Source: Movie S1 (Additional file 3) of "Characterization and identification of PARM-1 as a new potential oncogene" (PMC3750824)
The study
The authors examine PARM-1, a transmembrane protein of the mucin family. They express tagged mouse or human PARM-1 in cultured cells and test where the protein is found, how it is trafficked and whether it affects cell growth.

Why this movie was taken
It is part of the live-cell description of PARM-1 trafficking. NIH/3T3 mouse fibroblasts were transiently transfected with full-length human PARM-1 fused at its C-terminal end to GFP, and filmed by confocal microscopy 48 h later. The single grey-scale signal is hPARM-1-GFP; the caption refers to hPARM-1-GFP vesicles. Left panel: cells kept at 37°C. Right panel: cells incubated for 1 h at 4°C beforehand; the methods say such cells were held at room temperature during imaging. The caption gives one image every 2 s over 10 min, which fits the 300 frames, but the printed clock runs from 00:00 to 04:59 (apparently min:s), so the true time scale is uncertain. No scale bar is visible in the frames supplied.

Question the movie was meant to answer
Does temperature affect the behaviour of hPARM-1-GFP vesicles in living cells, and if so, how?

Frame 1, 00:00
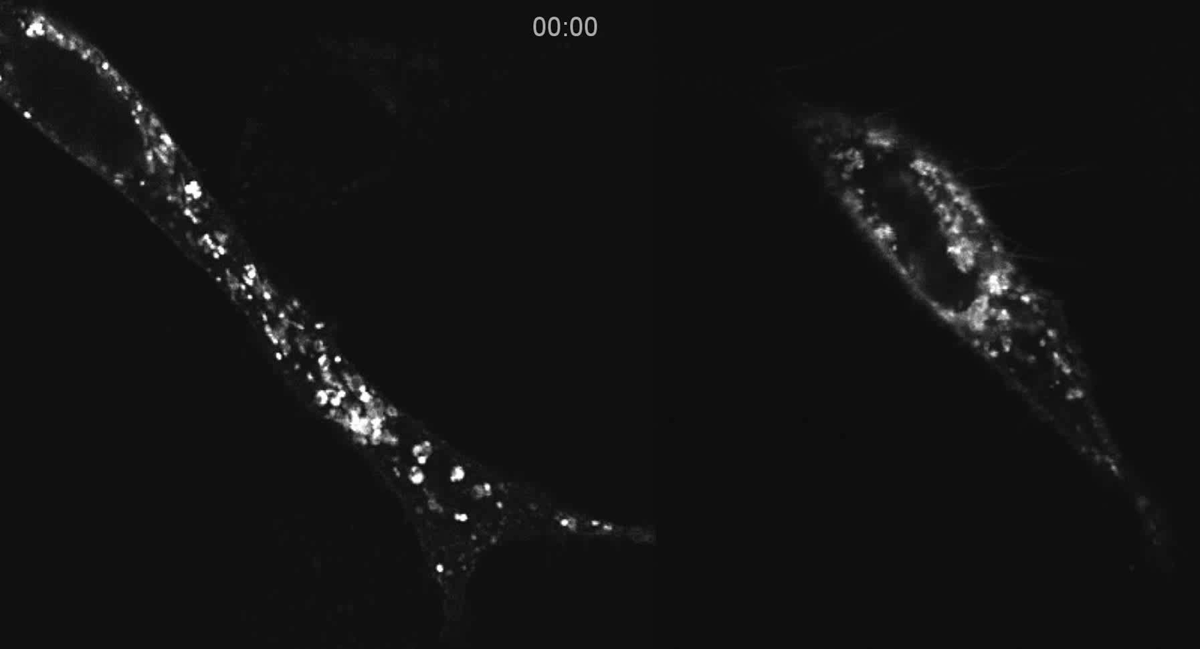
Each fibroblast is carrying PARM-1 through its membrane traffic. As a transmembrane mucin, PARM-1 should be made in the ER, pass through the Golgi, reach the surface and enter endosomes and lysosomes. Its C-terminal GFP should face the cytosol, marking the membrane of each carrier. In fibroblasts generally, kinesin and dynein haul such carriers along microtubules using ATP. Cold slows motors, fusion and fission, and 4°C can depolymerise microtubules, so the experiment asks how far vesicle behaviour depends on temperature.

In the 37°C cell, PARM-1 occupies a dense, mixed population of compartments beside the dark nucleus, along the elongated body and into a thin process. Small puncta and short tubules lie among larger, often clustered vesicles, some with bright rims and dim centres, as expected for a membrane protein around a lumen. These larger ones are probably late endosomes or lysosomes, but no second marker identifies them.

In the pre-chilled cell, PARM-1 is concentrated around the nucleus with fewer puncta toward the tail, while faint edge and fine surface extensions suggest a plasma-membrane pool. This could reflect cooling, or simply differences in expression, shape or focal plane between two cells. Motility cannot be judged from one frame.

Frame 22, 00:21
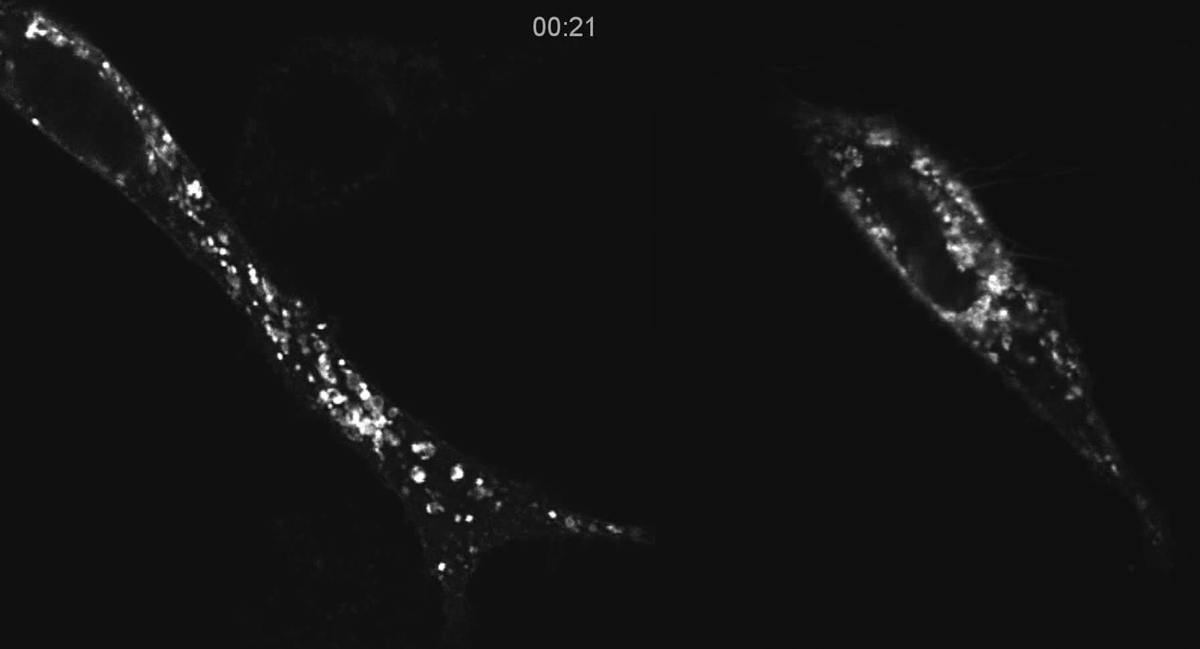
At 37°C, the fibroblast is rearranging its PARM-1 carriers on two scales. The small puncta and short tubules along the narrow body and in the thin process change position and spacing within seconds, while the large vesicles mostly stay put, shifting only slightly against their neighbours and showing changes in the brightness of their rims. Small carriers are probably making short motor-driven runs along microtubules lying lengthwise in the cell, whereas larger endosome- or lysosome-like bodies are held back by crowding, tethers or opposing motors. Two touching puncta near the fork move slightly apart, but this could be two carriers separating rather than fission.

In the pre-chilled cell, PARM-1 compartments around the nucleus and toward the tail keep nearly the same arrangement. This fits transport slowed by cooling, with carriers still loaded but not travelling far. One cell per condition cannot exclude a less motile cell, and the uncertain clock (about 21 or 42 s) prevents reliable speeds.

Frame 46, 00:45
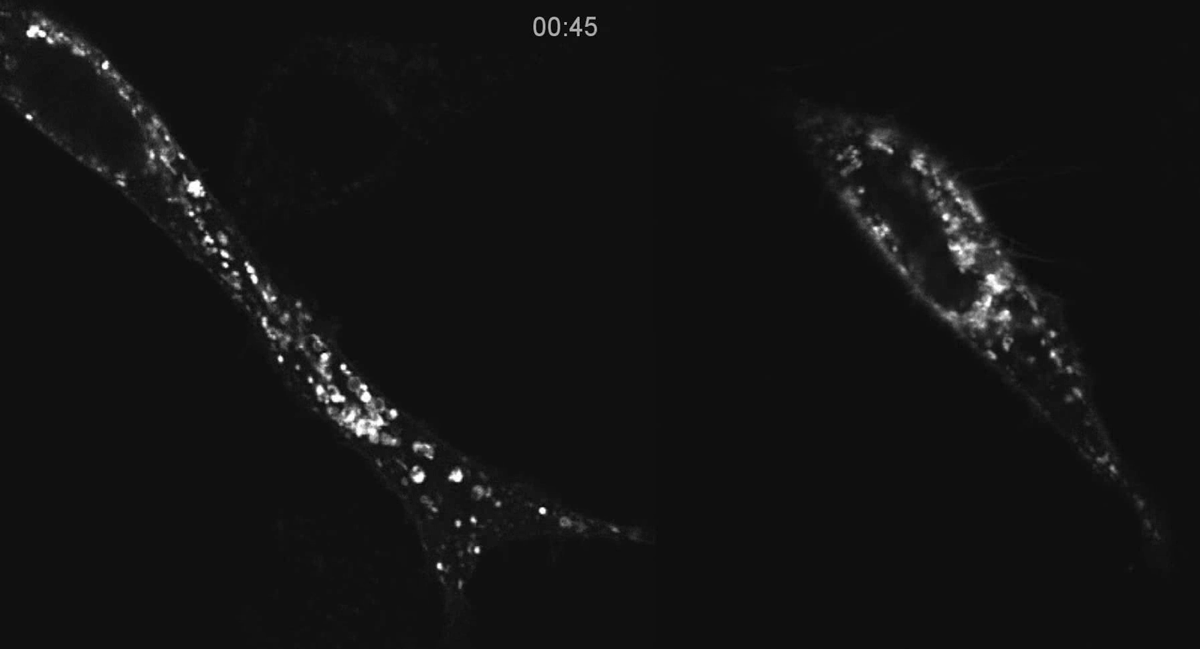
At 37°C, the fibroblast sends small PARM-1 carriers out from its large vesicles into the lower branch. At about 00:27 a short rod slides off the side of a dim-centred vesicle near the fork, darts outward in a few steps, backs up, then runs out again and reaches the branch neck by the end. Around 00:36 a second, rounder carrier leaves the rim of another large vesicle near the fork, where a bright punctum had been sitting, and travels past the fork puncta along the inner margin of the branch. Both look like release of docked carriers or budding of PARM-1 membrane, and the second departure helps explain why that vesicle dims; the two cannot be told apart at this resolution. If microtubule plus ends point outward here, kinesin probably drives these runs. In the thin process a punctum steps the other way, toward the cell body, then stays almost still, so both directions are in use at once.

A short tubule beneath the large cluster also lengthens, then shortens.

In the pre-chilled cell, PARM-1 compartments keep their arrangement, but one punctum beside the perinuclear mass creeps slowly tailward. Movement there is slow and local.

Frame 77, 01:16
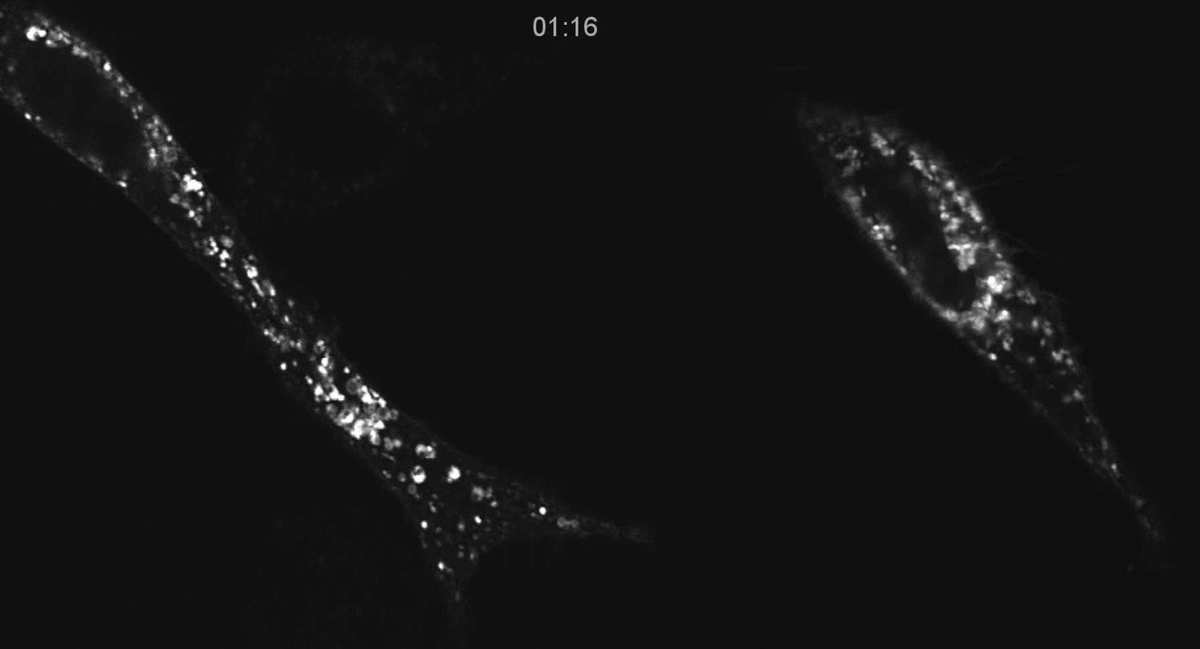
At 37°C, the fibroblast keeps reshuffling its small PARM-1 carriers around large compartments that hardly travel. In the large cluster, small puncta that were strung out like beads beside a dim-centred vesicle gradually pack against it and its neighbours, while that vesicle stays in place. Such contacts could allow endosome-lysosome fusion or brief content exchange, but no pair clearly merges, and crowding or overlap in depth would look similar. Higher in the narrow body, scattered puncta regroup into short clusters, probably through small back-and-forth steps rather than net flow toward one end.

The lower branch carries traffic both ways. The rod that ran outward moves on into the far part of the branch and waits there as a faint streak, while at about 00:55 another punctum sets off from the middle of the branch, runs to the margin on the cell-body side in roughly five steps, and parks. The bright punctum in the thin process remains parked, so carriers sharing the same cytoplasm differ in motor engagement or tethering.

In the pre-chilled cell, the perinuclear and tail compartments shift only locally and keep their overall pattern. PARM-1 carriers there show no sign yet of regaining fast long-range transport at room temperature.

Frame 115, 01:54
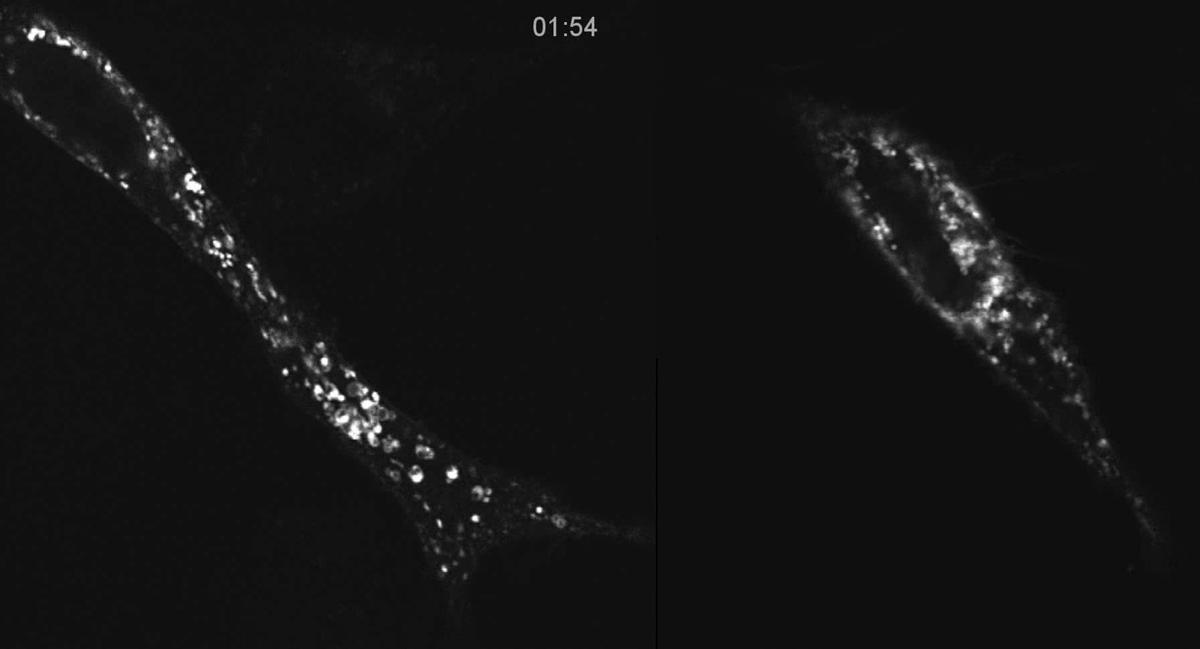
At 37°C, the fibroblast brings a PARM-1 carrier back from the far end of the lower branch. The faint streak waiting there starts inward at about 01:18, brightens as it passes the branch neck, and in about eight steps reaches the level of the fork, where it stops. It is probably the rod that ran outward earlier, so a pause of tens of frames did not end its journey; it changed direction. Switching from kinesin to dynein fits if plus ends point outward, and vesicles carrying both motors do reverse in this way in vitro (PMC10662051).

In the narrow body, separate puncta give way early in the interval to thin, lengthwise streaks that persist while changing length and spacing. Tubules drawn along bundled microtubules, or puncta in single file, would look much the same. The large vesicles again barely travel, and more of them show bright rims, which supports PARM-1 residing in their limiting membrane.

In the pre-chilled cell, perinuclear compartments hold their arrangement, but one tail punctum makes a short directed run toward the nucleus at about 01:17–01:22, meets a stationary neighbour and stays with it as one compact spot. Docking or fusion would look alike. Directed movement is therefore rare there, not abolished.

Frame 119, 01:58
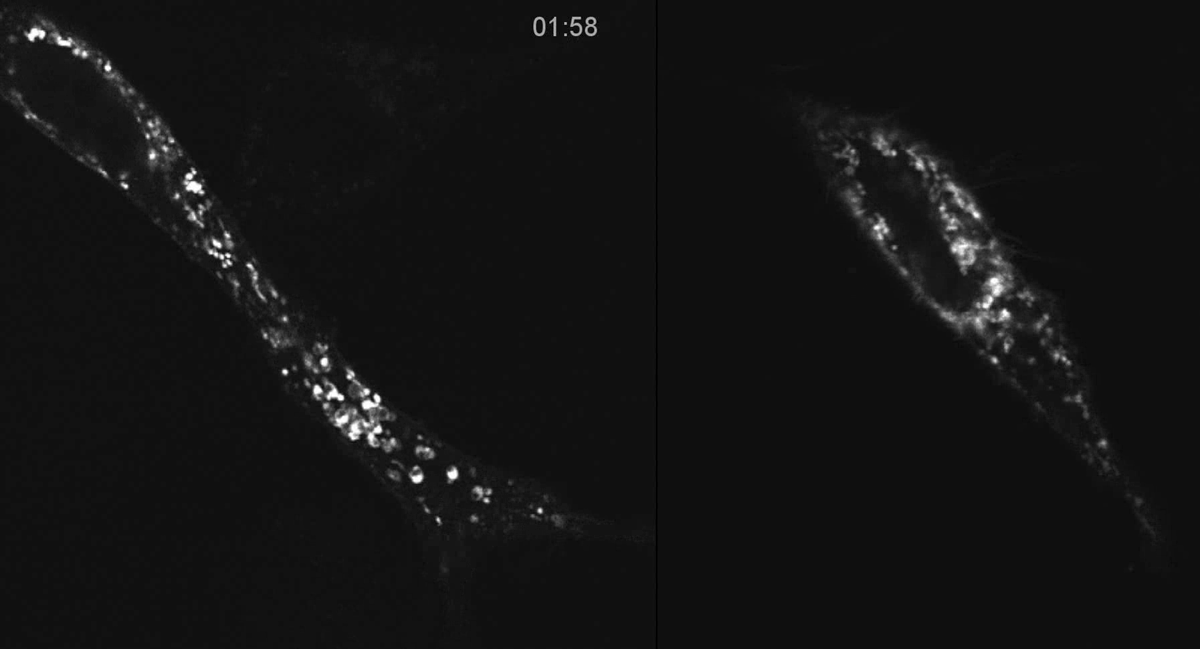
Over this short interval the 37°C fibroblast holds most of its PARM-1 compartments in place, so the abrupt loss of signal from the lower branch is probably not transport. Its puncta are present until the last step, then vanish together, while the single punctum and rimmed vesicle near the thin process dim without moving. Motors would carry puncta out along tracks, and degradation would be gradual. A sudden branch retraction should pile carriers up at the fork, yet two puncta there keep their places. The periphery more likely left the confocal plane, perhaps in a focus jump during the scan, although a local lift or contraction of the branch remains possible; return of the same puncta would favour the optical reading.

Elsewhere, the curved lengthwise streak in the narrow body persists almost unchanged, as a stable tubule or a paused file of carriers would. The pre-chilled cell shows no clear rearrangement.

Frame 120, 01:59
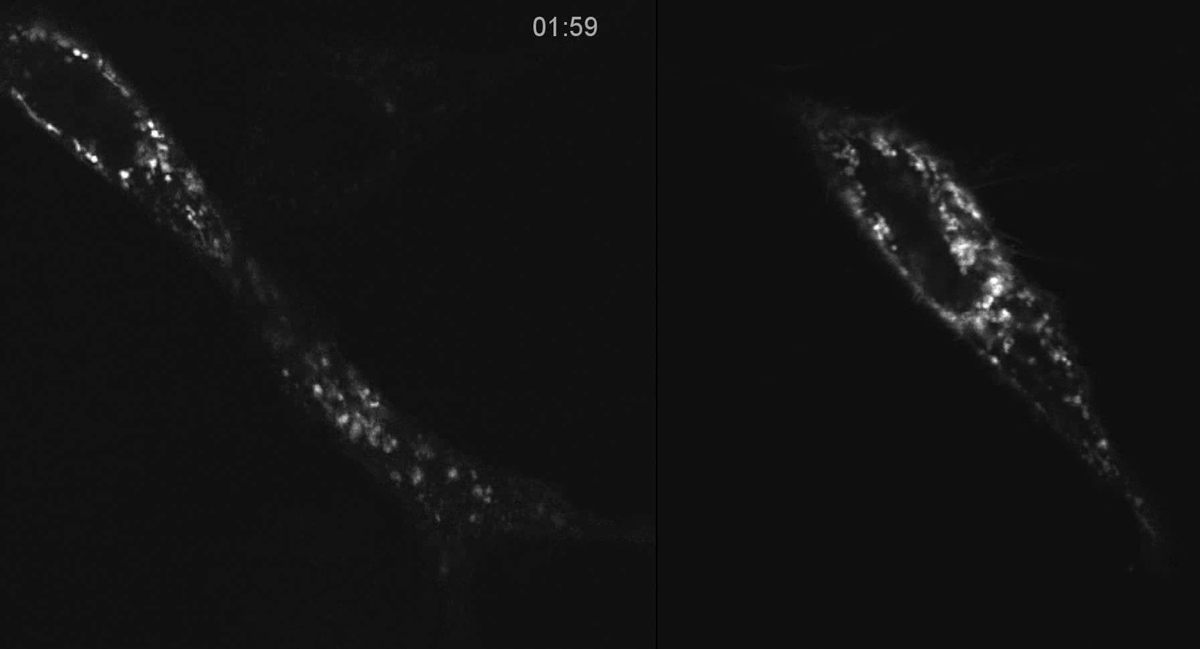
The 37°C fibroblast has probably not moved its PARM-1 carriers here; a different depth of the cell is now being sampled. Within one step the large vesicles beyond the narrow body dim and lose their sharp rims but keep their places, while carriers in the narrow body fade almost completely. At the same time, other puncta and short lengthwise streaks sharpen along and just below the nucleus. Transport, fusion or degradation could not replace so many compartments at once, so this favours a focus jump and weakens the idea of a local branch contraction, although a lift or settling of the whole cell remains possible.

The change suggests how PARM-1 is arranged in depth. Fibroblasts are usually thickest at the nucleus, so a higher plane would still cut perinuclear carriers while passing above the thin body. Puncta lining the nuclear margin show that carriers are stacked there at several levels.

The pre-chilled cell keeps its arrangement.

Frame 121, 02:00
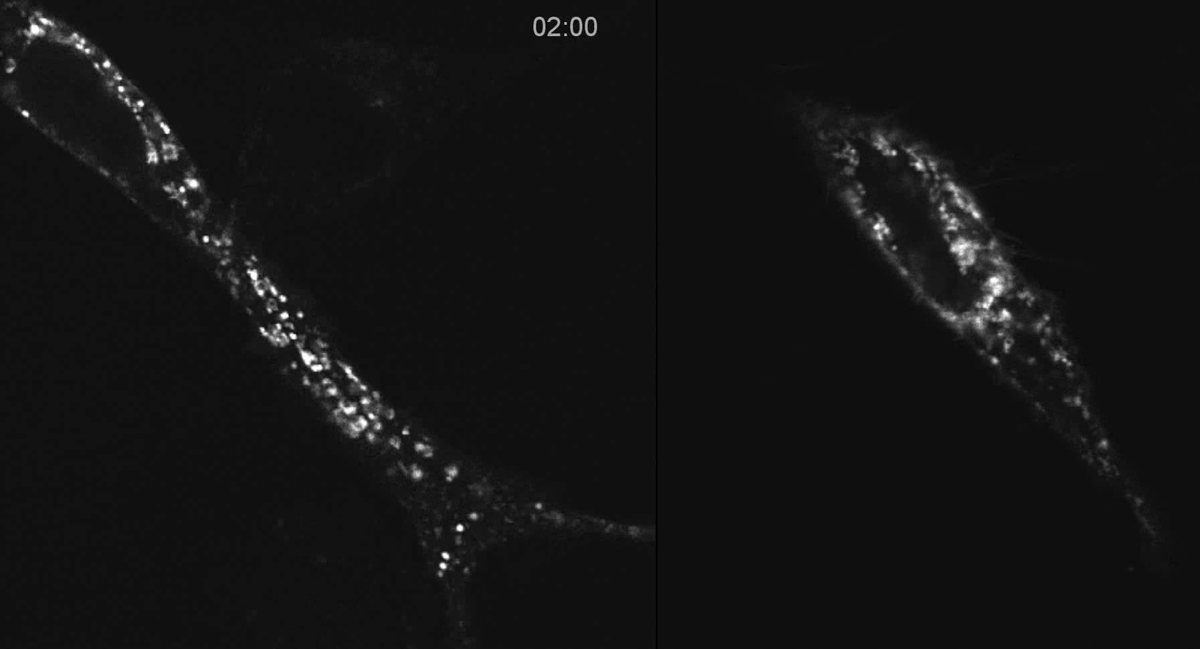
The 37°C fibroblast still has its PARM-1 carriers, but they are now being seen at a depth that differs from the one before 01:58. Within one step puncta and vesicles reappear throughout the narrow body, in the lower branch and in the thin process. Motors could not refill all these regions together, nor could new synthesis, so the losses came from focus, making branch contraction or a lift of the whole cell unlikely. The earlier plane has not returned, however. Some large vesicles beyond the narrow body regain outlines in nearly the same places, as expected for slow-moving bodies, but one near the base of the thin process stays at about half its former brightness, its rimmed neighbour is blurred, and the narrow body shows a largely different set of puncta. The bright puncta in the lower branch therefore cannot be matched to the earlier ones, and differences across this gap cannot be counted as transport.

The planes show uneven packing around the nucleus. Bright carriers lined both nuclear margins a moment ago; here they crowd one side, including ring-like vesicles, while the opposite margin is mostly a faint line, probably thin cytoplasm or surface membrane.

The pre-chilled cell's PARM-1 compartments show no clear movement.

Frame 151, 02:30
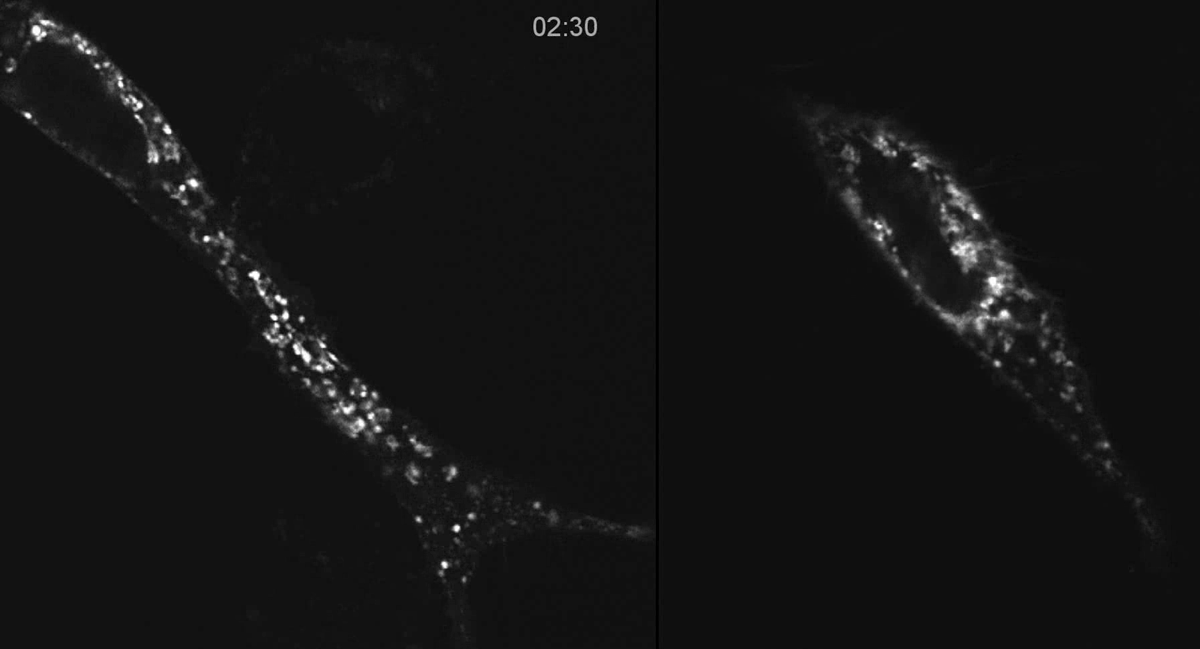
The 37°C fibroblast again shows directed carrier transport. In the lower branch, one of two neighbouring PARM-1 puncta stays beside its partner for the first half of the interval, then leaves and advances along the branch margin toward the cell body in successive steps of the same direction, while the partner stays parked. Its maintained direction favours motor-driven travel over diffusion. Dynein is the likely motor if microtubule plus ends point outward. The carriers were already distinguishable, so this looks like one engaging its motors or losing a tether, rather than fission.

In the narrow body, a row of beads draws out into a continuous lengthwise streak with a round punctum at the end farther from the nucleus. At about 02:19 that punctum separates from the streak across a visible gap and moves on, and the streak shortens toward the nucleus. A tubule stretched along a microtubule and shedding a carrier at its tip would fit well; because the streak began as beads, a file of carriers whose leader moves off remains possible. Large rimmed vesicles barely travel.

The pre-chilled cell shows only local shifts and no comparable run.

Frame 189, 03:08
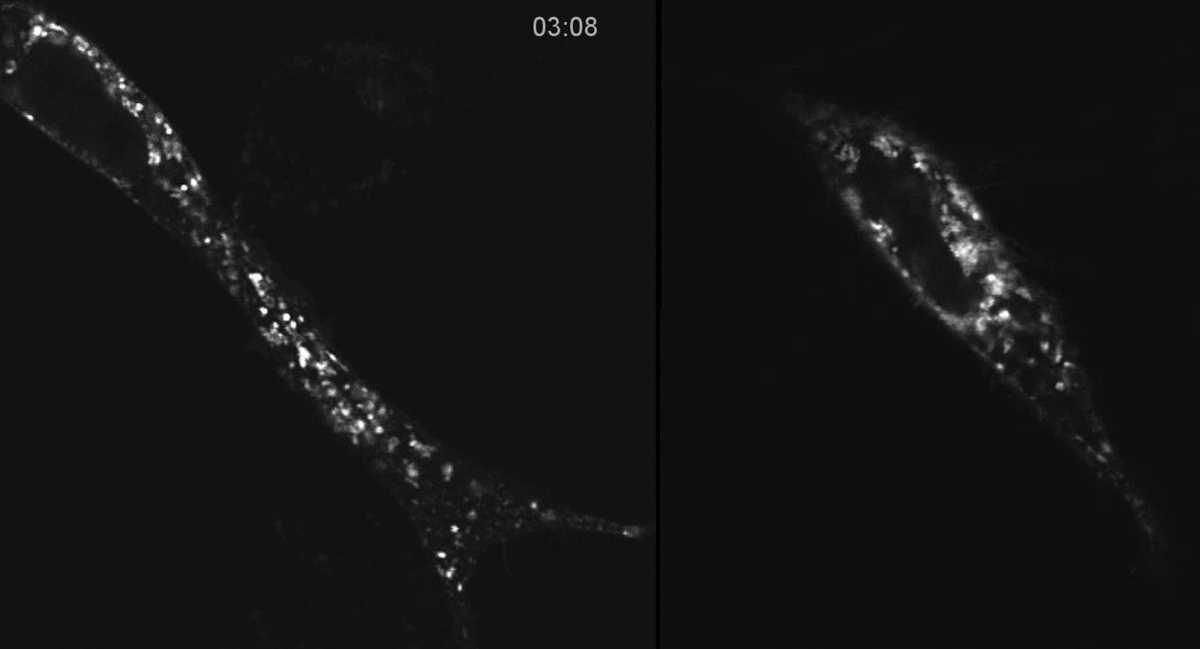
The 37°C fibroblast now sends PARM-1 carriers outward along the lower branch. The main run starts at about 02:32: a small rod appears below the fork, meets the parked partner punctum, and the two overlap for about two steps. An elongated carrier then leaves on the far side and runs through the neck into the distal branch in about seven steps, while a round one is left nearer the fork. They could have passed each other, exchanged membrane, or fused briefly and split; the movie cannot separate these. The distal carrier pauses, then slips part of the way back, and the round one also drifts outward again.

The punctum at the branch margin, probably the one that travelled inward earlier, reverses too: it creeps, then moves faster outward, and ends close to the branch puncta but still distinct. Switching between dynein and kinesin, or a tug-of-war, would explain these reversals. The bright punctum at the fork stays parked throughout.

In the narrow body, a thin lengthwise PARM-1 streak persists with only small changes in length, as a stable tubule or a paused file of puncta would.

In the pre-chilled cell, puncta between nucleus and tail regroup locally, while the perinuclear pattern holds, with no clear long run.

